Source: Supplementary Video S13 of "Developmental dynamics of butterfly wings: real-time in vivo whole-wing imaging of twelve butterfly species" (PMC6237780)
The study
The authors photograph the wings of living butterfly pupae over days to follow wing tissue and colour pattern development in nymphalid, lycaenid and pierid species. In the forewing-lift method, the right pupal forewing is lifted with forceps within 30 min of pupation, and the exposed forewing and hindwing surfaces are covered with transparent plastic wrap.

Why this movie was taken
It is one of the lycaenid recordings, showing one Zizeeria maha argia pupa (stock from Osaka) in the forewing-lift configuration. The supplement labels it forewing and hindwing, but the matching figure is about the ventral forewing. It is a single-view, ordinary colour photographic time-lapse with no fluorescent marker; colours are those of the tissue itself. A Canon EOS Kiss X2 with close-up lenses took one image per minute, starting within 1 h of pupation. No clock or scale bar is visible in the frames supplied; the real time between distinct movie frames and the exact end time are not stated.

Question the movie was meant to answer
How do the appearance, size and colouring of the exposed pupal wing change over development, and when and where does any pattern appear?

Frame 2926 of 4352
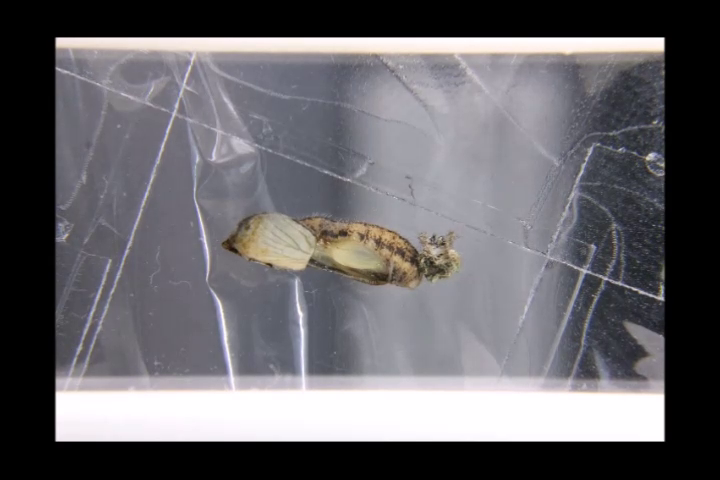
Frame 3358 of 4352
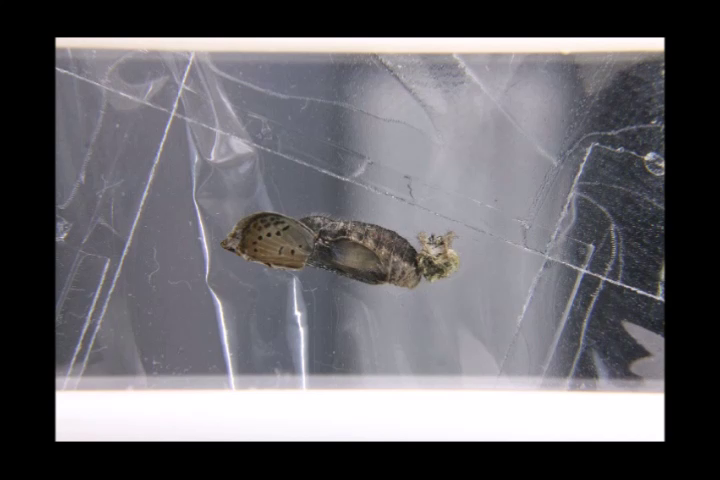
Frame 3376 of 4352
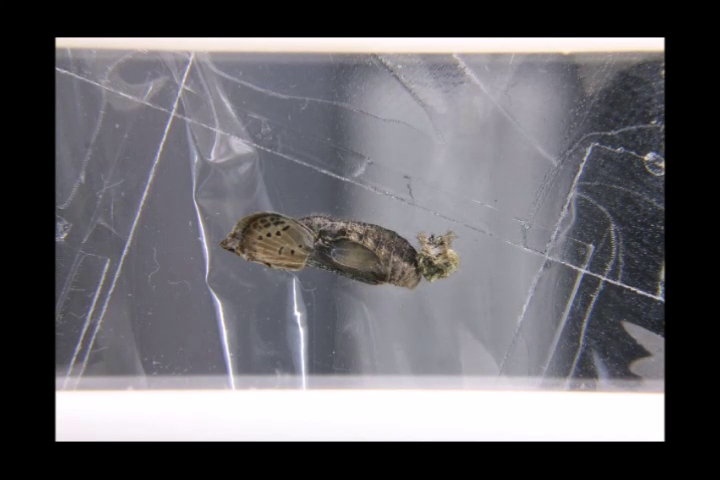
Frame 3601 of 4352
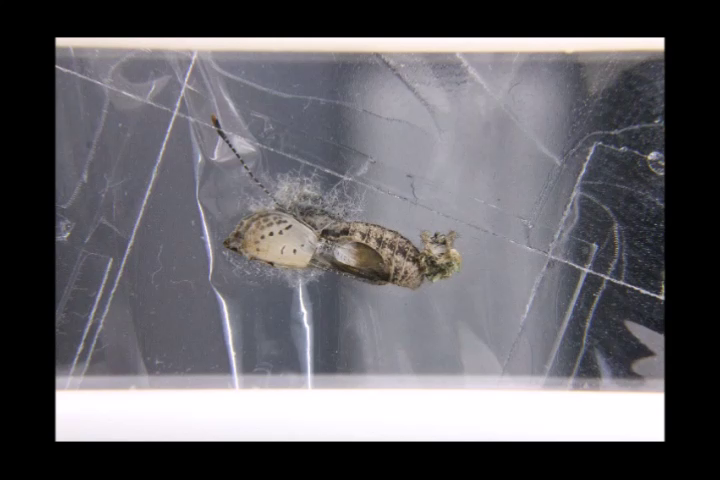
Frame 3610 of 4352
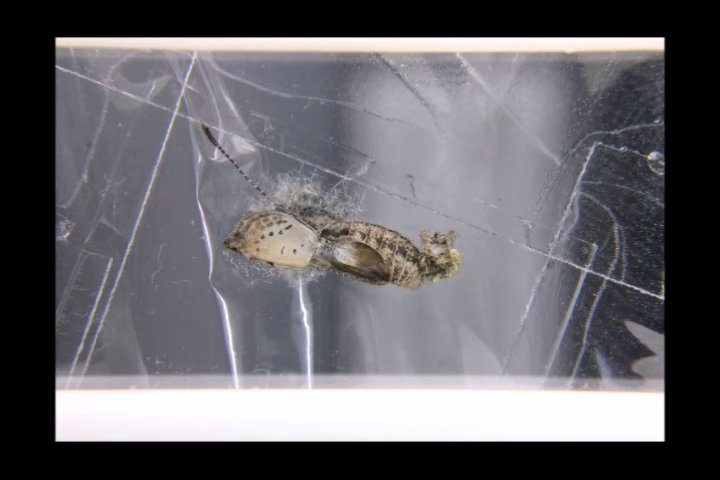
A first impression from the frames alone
The forewing ground darkens and then pales again around fixed spots, an optical reversal rather than pigment loss. Seen: the ground goes from amber-cream (3086) to dark grey-brown (3333-3358), then to cream by 3457, while the dark spots hold their positions and stay dark. Established: finished melanin is not normally withdrawn from scales, and air between and within scales restores scattering. Inference: much of the darkening came from wetting or index matching over a dark background. The darkest stage would then overstate final pigmentation, which matters for any colour-based staging of pupae.

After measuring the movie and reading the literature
Butterfly wing darkens, then pales, before eclosion
Late in pupal life, the lifted forewing of a pale grass blue turns dark grey-brown while its black spots form and then goes cream again; comparison movies suggest the darkening needs real pigment rather than just a wet wing over a dark backdrop, and that the paling is probably air replacing fluid in the scales, which was not tested.

What could not be tested comes first: nobody here dried, rewetted or split a wing, and the hidden face is never in view, so the causes below are inferred.

The reversal itself is real. In the lifted Zizeeria maha forewing, ground brightness fell from 171 (frame 3129) to 83 (3345) and returned to 163 (3457), in 4 of 4 patches, while the adjacent background stayed at 98-104. Spots kept position to about a pixel, but 4 of 4 also paled, from a mean of 34 to 84, so 'stay dark' is only partly right. Paling appears first as radial streaks, then fills the sectors between. The ground reversal is seen in 2 of 2 Z. maha ventral forewings, but in the second (S12) it is only partial before eclosion and the spots hardly pale.

The first reader attributed much of the darkening to wetting over a dark background. Three measurements speak against that as the main cause. The ground ends darker than the background beside it (ratio 0.80). In S12 it falls from 161 to 39 in a scene whose lighter background reads about 145. In the one Pieris rapae movie (S18), white ground falls only from 188 to 177 and the hindwing disc over the body does not fall, while a spot falls from 179 to 28. The limits matter: background was measured beside the wings, P. rapae is one animal of another family, and its 6-7% drop leaves room for some wetting effect.

The reader's second half, paling without pigment loss, fits better. In P. rapae, pale ground, disc and spots brighten together (177 to 225, 176 to 228, 29 to 78), and dorsal areas brighten in both other Z. maha movies measured (S12 hindwing base 23 to 139; S14 proximal forewing 48 to 146). S14 was unoperated, so the forewing lift is not required. Air entering scales would do this, but no movie shows air.

My best account is melanin seen through fluid-filled tissue, then masked by air-restored scattering (about 0.75). Whether dorsal melanin shows through is open: S14 blackens distally first, yet the S13 fall map is nearly uniform, which counts against it.

The source's Fig. 8b stops at panel 9801, before the paling; Figs 8a, 8c and 10a contain brightened late panels, and a pre-eclosion stage is named but not explained. The same group's later Z. maha paper does not mention the reversal in its coloration section. The event is expected physically; its use is a caution for staging pupae by colour.

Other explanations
A. First reader: darkening mostly wetting/index matching over a dark backdrop. For: nearly full recovery in S13; small ground drop in P. rapae. Against: ground darker than background; S12; P. rapae disc over the body. As main cause about 0.15; reduced scattering probably contributes by revealing pigment. B. Which melanin: dorsal face showing through (about 0.4) or ventral ground melanin (about 0.6). Against dorsal: S14 blackens distal before proximal (4257: 99 v 140), whereas the S13 fall map is nearly uniform. For dorsal: same late stage as dorsal blackening, and some distal-first fall in S12. Not separated. C. Pigment loss: about 0.02; unmelanised P. rapae wing brightens in the same jump. D. Exposure, drift, focus: <0.02. E. Paling as lifting from plastic wrap, injury drying or adult movement: about 0.15 as sole cause; in S13 scales and an antenna are out by 3580, but paling is largely complete by 3457, and the unoperated S14 wing also brightens.

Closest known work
Nearest opened: PMC6237780 (source; opened), whose figures show re-brightened wings and which names a pre-eclosion stage; left as new here is only the measurement of the fall and rise and the cross-movie argument that melanin is needed. PMC8320941 (same species, opened in part): spot order and whitening; its coloration section does not mention the reversal; its Fig. 10 and video S6 were not viewed. PMC3931798 (J. orithya, opened in part): pigment deposition until just before eclosion; no reversal in the passages read. PMC8776771 (moth pupa MRI, opened in part): body fluid moves and air sacs expand in the last two days; no wing optics. PMC6308452, PMC6566255 (abstracts only, not opened): vapour changes reflectance of finished lycaenid scales. Air filling of scales near eclosion is recalled general knowledge, not found in the searches.

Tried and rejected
Exposure or illumination: background flat. Drift: registration and spot centroids. Wetness alone as main cause: P. rapae, where the same measurement detects spot darkening and the later white jump, one animal. Fall-time map as a print of the dorsal pattern: nearly uniform, so no support for show-through. Forewing-versus-hindwing delay as evidence of local drying: dropped as strong evidence, because in S13 the hindwing window rises in two steps (104->123 by 3497, then about 3750) after adult movement begins. S15 and S1 seen, not measured (checks sheet series, 18, 37).

